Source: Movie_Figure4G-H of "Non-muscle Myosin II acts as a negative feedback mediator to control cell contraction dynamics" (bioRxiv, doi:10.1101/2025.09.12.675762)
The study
The authors use U2OS cells to examine how Rho, Myosin II and actin are linked in the network that controls cell contraction, perturbing the kinase ROCK1 over the long term or rapidly with light.

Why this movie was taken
To test a light-controlled method for targeting ROCK1 to the plasma membrane. One live U2OS cell is filmed by TIRF microscopy, which shows the region near the attached surface. Left: mTurquoise2-ROCK1-eDHFR, the perturbation construct. Right: mCherry-Myosin IIa heavy chain, the readout. An artificial membrane receptor (HaloTag, mCitrine) is not shown. At time 0 a single 405 nm TIRF pulse uncages a chemical dimerizer meant to link ROCK1 to the receptor. The printed clock runs from -04:00 to 06:16 min:sec, 8 s per frame. Scale bar 10 µm.

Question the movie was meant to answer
Do the ROCK1 and Myosin IIa signals change after the light pulse, and if so when, where and how?

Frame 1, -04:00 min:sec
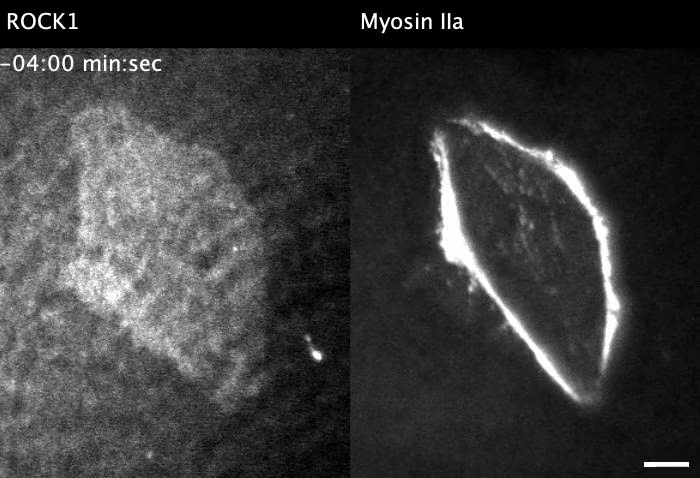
This U2OS cell pulls on its substrate with bundles of actin and bipolar Myosin IIa filaments. From other work, active Rho turns on ROCK1, which phosphorylates myosin light chain and inhibits the phosphatase that reverses this, so filaments assemble and contract. The experiment will test whether bringing ROCK1 to the plasma membrane with light is enough to change myosin in that network. The eDHFR tag should hold ROCK1 on one end of the dimerizer, and the HaloTag receptor the other, once the pulse removes the cage.

Four minutes before the pulse, ROCK1 is weak and diffuse but fills the whole attached footprint, as expected for a mostly cytosolic kinase, with no sharp enrichment along the membrane. A somewhat brighter patch at one flank may be thicker cytoplasm within the TIRF layer rather than bound kinase.

Myosin IIa is already strongly organised. It forms thick, nearly continuous bundles along both long margins, while the central attachment area holds only sparse, short streaks. The cell thus has a pre-existing contractile frame, probably under tension, though one frame cannot show force. On the ROCK1-bright flank the cell extends several micrometres beyond its thick bundle, and small myosin spots lie over this outer sheet, so they are probably young filament clusters in a lamella. The poorly populated centre leaves room to detect new myosin recruitment.

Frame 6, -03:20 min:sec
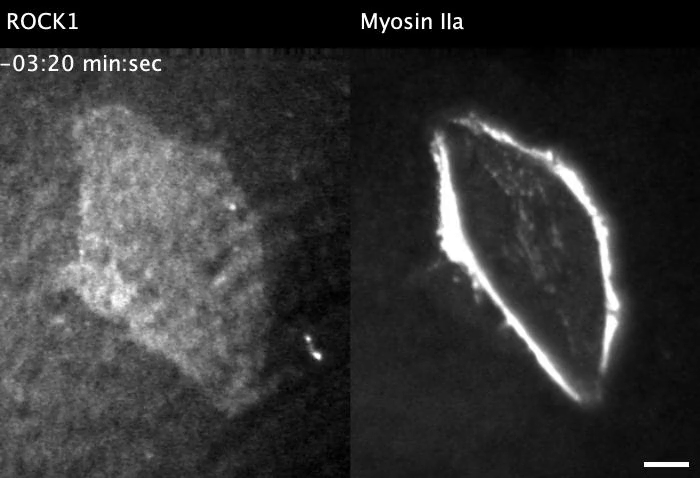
The cell holds its contractile network close to steady state over these 40 s, still without uncaged dimerizer. Myosin IIa bundles along both margins keep their position, and the cell outline neither draws in nor spreads. From other work, such bundles can stay in place while their filaments exchange, so a stable shape does not mean inactive myosin; contraction is probably balanced by adhesion and the stiffness of the substrate. The faint central streaks shift slightly in detail, which fits small-scale filament turnover or movement, but they show no net gain.

The network is not static at the flank: small myosin clusters over the outer sheet travel inward toward the thick bundle at roughly 2 µm per minute. This is the retrograde flow expected of a lamella, which feeds young filaments to a bundle further in.

ROCK1 stays diffuse and weak, with no progressive enrichment, so there is no visible sign of dimerizer leaking from its cage. Its brighter patch covers the same lamella and does not change with the moving clusters.

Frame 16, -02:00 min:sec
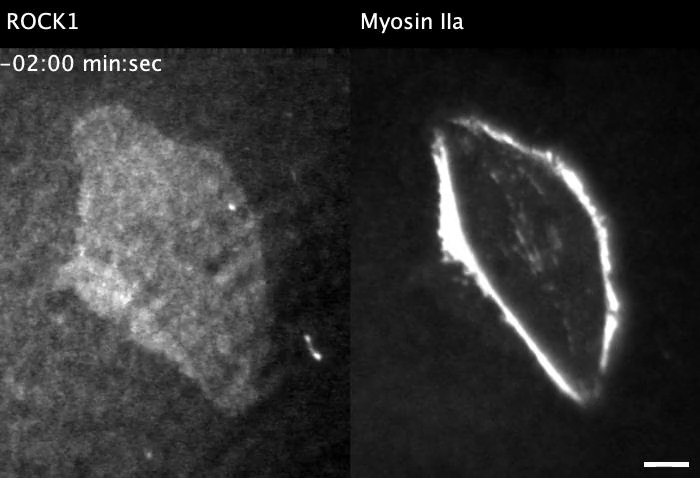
The cell stays in its contractile steady state for another 80 s, with small-scale myosin remodelling but no overall contraction. The marginal Myosin IIa bundles keep their course, so tension and adhesion probably remain balanced; the bundle along the upper flank becomes only slightly thinner. In the centre, the sparse streaks rearrange and some look slightly crisper by the end, but they stay few and short. This probably reflects filaments assembling, moving and disassembling on thin actin bundles, and it sets the background fluctuation that any response to light must exceed.

On the opposite flank, myosin clusters keep flowing inward across the lamella at about 2 µm per minute and reach the thick bundle, so the spurs there shorten mainly because they are carried in. In U2OS cells, arcs fuse during such centripetal flow into thicker contractile bundles [PMC4714978], and this flank probably supplies its bundle in the same way.

ROCK1 still shows no sustained gain in the TIRF layer; its bright flank patch only flickers. The kinase therefore appears not to be recruited before uncaging, and the lamellar flow runs without visible ROCK1 redistribution.

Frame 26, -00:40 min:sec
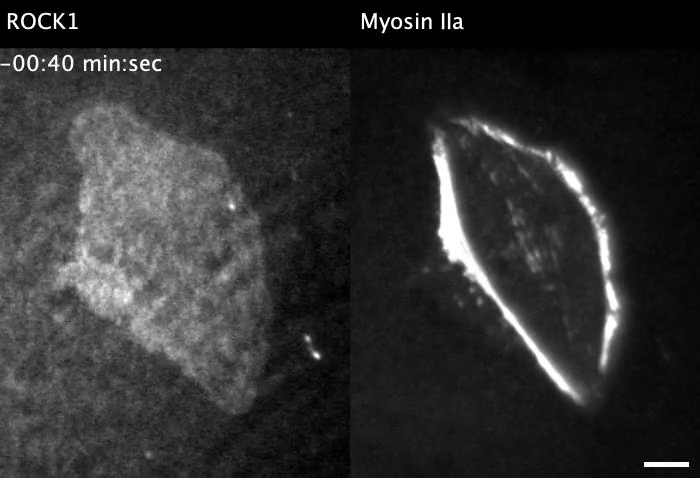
The cell keeps feeding small Myosin IIa clusters into the flank bundle while the dimerizer is still caged. Just outside the thick bundle a fresh set of discrete clusters appears over these 80 s, along with a faint spur reaching further out. They arise in the lamella and move inward at about 2 µm per minute, so this is more material entering a steady flow rather than a separate event.

The ROCK1-bright patch covers this flank but does not brighten along with the new clusters. They probably form under the cell's own Rho and ROCK activity, without detectable extra kinase at the membrane.

The opposite, upper-flank bundle loses myosin over the same interval: it becomes narrower and starts to look beaded, while the flank with the lamella holds its own, so bleaching alone does not explain the loss. The contractile frame is therefore slowly redistributing myosin before any light is given. The central streaks only rearrange and the cell keeps its outline. New flank clusters after the pulse would therefore be weak evidence of a response; sustained gain across the sparse centre would be stronger.

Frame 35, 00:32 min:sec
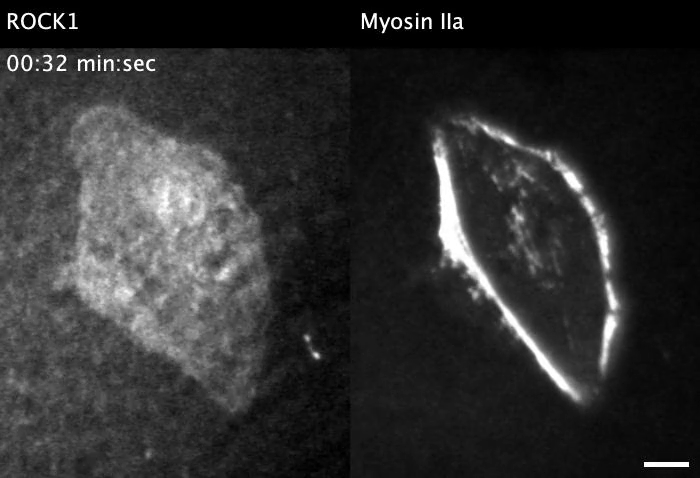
The cell now gathers ROCK1 at its attached surface, as expected if the pulse has uncaged the dimerizer and the membrane receptor is capturing cytosolic kinase. ROCK1 is already slightly raised in the 00:00 frame and reaches half of its eventual gain after about 16 to 24 s, far above the earlier flicker. The gain forms one compact domain in the upper centre, roughly 15 to 20 µm across at half height, while the rest of the footprint gains nothing. In a companion recording of another cell, ROCK1 instead rises over nearly the whole footprint. Uncaging here therefore probably reached only a local spot, although the pulse is described as covering the whole attachment area.

Myosin IIa increases inside the same domain. A cluster near the upper flank bundle reaches about 2.4 times its pre-pulse level by 00:32, but it was already starting to brighten from about -00:16, so part of its gain may be spontaneous. The streaks further down the domain start to gain at about 00:16, after ROCK1, and are up by about a third, which fits filament assembly driven by recruited kinase. The centre outside the domain stays flat.

The upper-flank bundle continues to thin through the pulse, a trend that began earlier. Lamellar clusters on the other flank keep flowing inward as before.

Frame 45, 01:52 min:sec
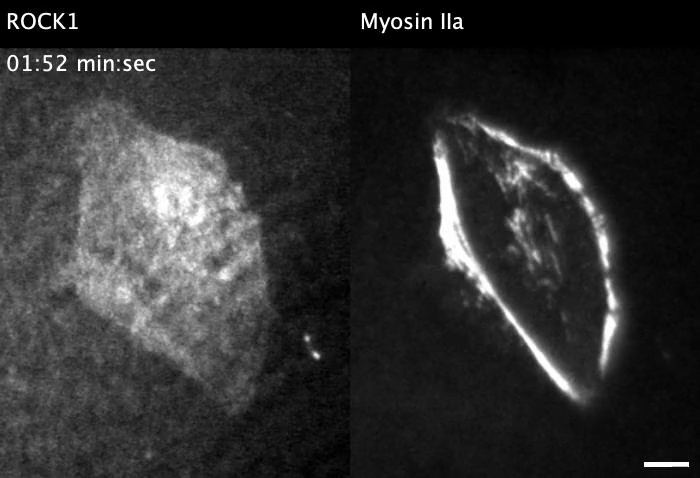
The cell keeps ROCK1 at its attached surface and builds up Myosin IIa in the same domain, so the response outlasts the earlier flicker. ROCK1 continues to rise in the upper centre, more slowly than just after the pulse, and concentrates into a few lumps. Outside the domain, ROCK1 dims by roughly a tenth in the flank patch, the upper corner and the lower end alike, having been stable before the pulse. The captured kinase is thus probably being drawn from the shared cytosolic pool, since bleaching should not set in only now.

Central myosin clusters brighten and link into longer, partly branched streaks: the upper cluster reaches about five times its pre-pulse level and the lower streaks nearly double, while the centre outside the domain gains nothing. This fits bipolar filaments assembling and aligning on actin as ROCK1 raises light-chain phosphorylation, and the confinement weakens the spontaneous-remodelling explanation. Minutes-long myosin build-up after a seconds-fast upstream signal is also known from GEF-H1 recruitment in U2OS cells [PMC7710677].

The upper-flank bundle stops losing myosin and stays thin and beaded. The outline barely moves, so any added tension is probably still borne by adhesions. Lamellar clusters keep flowing inward, as before the pulse.

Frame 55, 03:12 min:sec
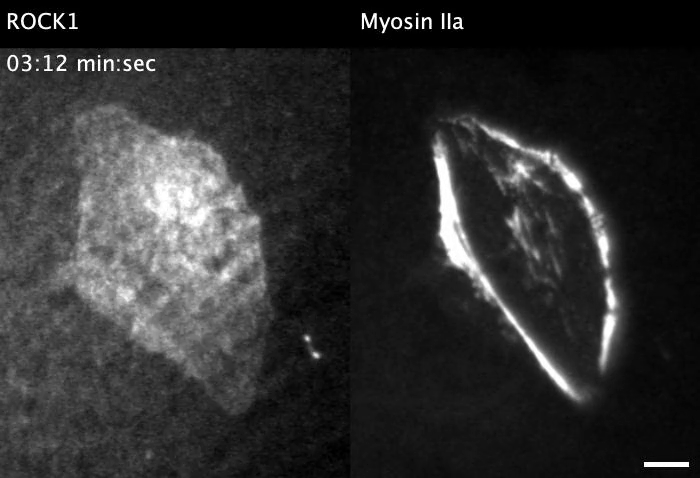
The cell now holds a near-plateau: recruited ROCK1 stays at the attached surface, and central Myosin IIa stops growing overall. ROCK1's domain gains far less than in the first half minute and hardly widens. Most of the accessible kinase or receptor sites may already be engaged, or uncaged dimerizer may be used up; bleaching could also hide slow further capture.

The upper myosin cluster peaks at about 02:24 and then begins to fade, while the streaks below it keep their places and shift only in detail. This fits filament assembly and disassembly coming back into balance at a higher level, perhaps because phosphatase activity or the local actin supply limits growth. The streaks occupy only part of the ROCK1 domain, so kinase at the membrane alone probably does not set where myosin builds up.

The upper-flank bundle, thin since before the pulse, starts to regain myosin near the end of the interval. Beyond the bundle on the other flank, lamellar clusters become fewer, but those present still move inward. The outline holds, so no whole-cell contraction is visible.

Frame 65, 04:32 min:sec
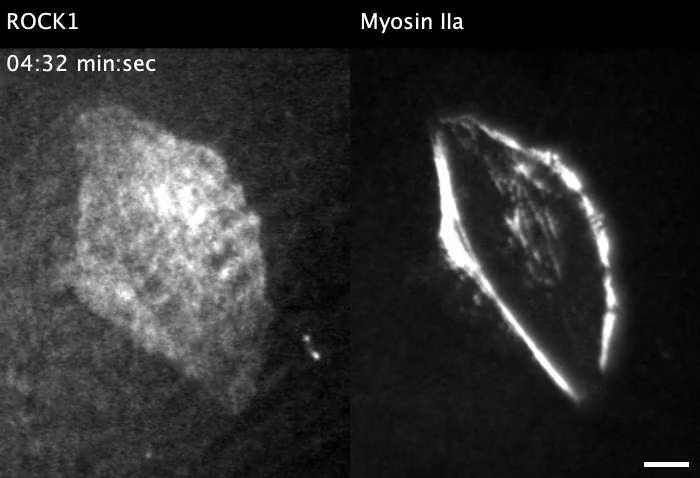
The cell sustains its response: ROCK1 stays at the attached surface more than four minutes after one pulse, while Myosin IIa in the centre rearranges more than it grows. ROCK1's domain keeps its place and width, and its lumps shift only slightly. A freely diffusing receptor would probably have spread a local spot by now. In earlier work with this approach the artificial receptor was anchored to antibodies on the glass [PMC7710677], so a largely immobile receptor is the likely reason.

The upper central myosin cluster dims, while streaks below it become somewhat brighter, crisper and more parallel, roughly along the cell's long axis. Filaments are probably being redistributed and aligned on actin under tension. The centre still holds far more myosin than before the pulse, so steady kinase is compatible with continuing turnover.

The upper-flank bundle beside the ROCK1 domain now thickens again along most of its length, reversing its earlier loss. Recruited ROCK1 may contribute, but the opposite bundle's lower part also recovers from a dip well outside the domain, so spontaneous redistribution is possible.

Lamellar clusters beyond the other flank reappear late in the interval and again move inward. The outline still holds.

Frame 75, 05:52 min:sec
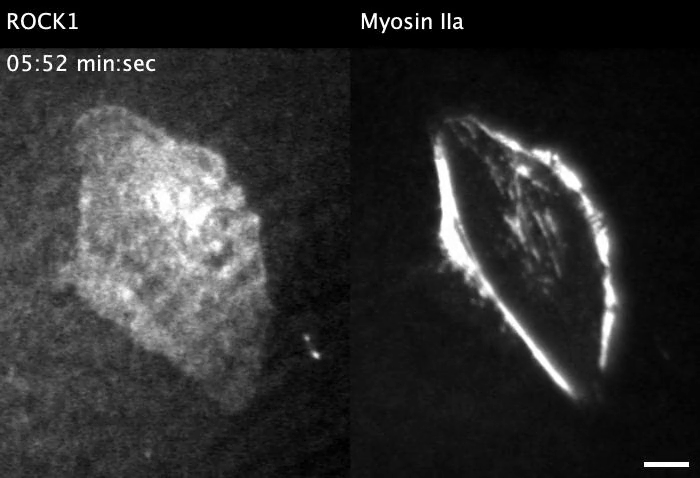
The cell remains in its raised state: ROCK1 stays bound at the attached surface nearly six minutes after the pulse, and central Myosin IIa persists with little net gain. The ROCK1 domain keeps its place with only small changes in its lumps, so recruitment appears stable rather than a brief pulse, although steady brightness does not show that kinase activity is constant.

Central myosin streaks stay roughly parallel to the long axis, and fine streaks toward the upper tip become clearer. Filaments are probably still exchanging and aligning on existing actin bundles.

The margins are still changing. The upper-flank bundle continues to gain myosin and has recovered most or all of what it had lost around the time of the pulse. Near the lower tip the myosin bundles draw inward by about half a micrometre and faint myosin at the very tip fades, perhaps a slight local contraction or lifting of that end. This is outside the ROCK1 domain and too small to count as contraction of the cell.

Clusters in the lamella of the other flank are carried in until they form a ragged fringe against the thick bundle. The flow keeps the same speed, about 2 µm per minute, as before the pulse, so it cannot be credited to recruited ROCK1.

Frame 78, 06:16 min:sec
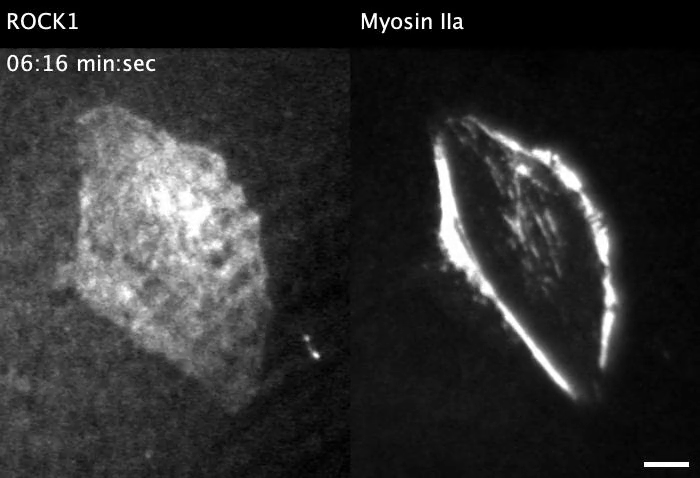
The cell ends the movie in the same raised state, with little visible change over these 24 s. ROCK1's domain keeps its place and brightness, and the central Myosin IIa streaks hold their pattern, while the upper-flank bundle is still thickening slightly. The centre has largely settled rather than still building toward contraction.

Across the movie, ROCK1 rises within seconds of the pulse in one compact upper-central domain and stays for over six minutes. Myosin inside that domain builds up over about two and a half minutes; then the upper cluster partly fades while the streaks below it align and end at about twice their pre-pulse level. The centre outside the domain gains nothing. This fits captured kinase shifting the local balance toward filament assembly, probably until phosphatase activity or available actin limits it.

The link stays tentative in this cell alone: the upper cluster began to brighten about 16 s before the pulse, myosin gained in only part of the ROCK1 domain, and there is no light-only control. The margins mostly keep their course, so any added tension remains unmeasured.

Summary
This U2OS cell pulls on its substrate through Myosin IIa bundles along both margins. From other work, ROCK1 favours myosin filament assembly by raising light-chain phosphorylation. From -04:00 until the pulse, ROCK1 stays weak and diffuse, and the centre holds only sparse, shifting myosin streaks. On one flank, small clusters flow inward across a lamella at about 2 µm per minute and join the thick bundle; this continues unchanged after the pulse. The opposite, upper-flank bundle thins from before the pulse.

After the pulse, ROCK1 rises in one compact upper-central domain, reaches half its gain in about 16 to 24 s, then gains slowly and stays. ROCK1 elsewhere dims slightly, which fits uncaged dimerizer drawing kinase from the cytosol onto the receptor. Inside the domain, myosin clusters brighten and link into streaks by 01:52. The upper cluster peaks near 02:24 at over five times its pre-pulse level and then partly fades, while the streaks below become more parallel and end at about twice theirs. Assembly and disassembly have probably rebalanced, perhaps limited by phosphatase activity or actin. The upper-flank bundle regains its myosin after about 03:00. The cell does not visibly contract as a whole, apart from a roughly half-micrometre drawing-in near the lower tip.

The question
The movie answers mostly. ROCK1 clearly changes: it begins to rise in the 00:00 frame and remains enriched at 01:52, 04:32 and 06:16, but only in the upper-central domain. Myosin IIa also changes, within that domain: from about 00:16 in the lower streaks, over about two and a half minutes in the upper cluster, and persistently to 06:16. The centre outside the domain shows no gain.

The local ROCK1 pattern looks like spot uncaging, as the file is listed, rather than uncaging of the whole attachment area. In the companion recording listed for Figure 4G-H, ROCK1 rises over nearly the whole footprint and myosin gains at the margins as well as in the centre.

Place and timing support an effect of ROCK1 on myosin but do not prove it in this cell: the upper cluster starts to brighten about 16 s before the pulse, and there is no light-only, no-dimerizer or kinase-dead control. In related work, recruiting full-length ROCK1 locally raised Myosin IIa, whereas ROCK1 lacking its C-terminal PHC1 domain did so far less [PMC13646499].

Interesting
1. The ROCK1 domain stops widening after about two minutes and holds its shape to the end. Earlier work anchored such receptors to antibodies on the glass [PMC7710677], so an immobile receptor probably keeps the spot in place. I am fairly confident of this; the dark gaps within the domain are less certain and may be poor membrane contact. Imaging the receptor and a plain membrane marker, with FRAP, would separate these.

2. Myosin gains very unevenly inside the domain: about fivefold in a cluster that was already starting to brighten before the pulse, about twofold in existing streaks, and little elsewhere. Existing actin or local Rho activity may decide where ROCK1 can act. I am confident of the mismatch, less of the reason. Actin and Rho-sensor imaging, and uncaging with a kinase-dead ROCK1, would test it.

3. The upper-flank bundle thins and becomes beaded from before the pulse until about 02:00, then thickens again to 06:16. Its loss cannot have been started by ROCK1; its recovery might be helped by it, or both may be a slow spontaneous redistribution or a change in height within the TIRF layer. Traction force measurement, photoconvertible myosin and light-only cells would help.

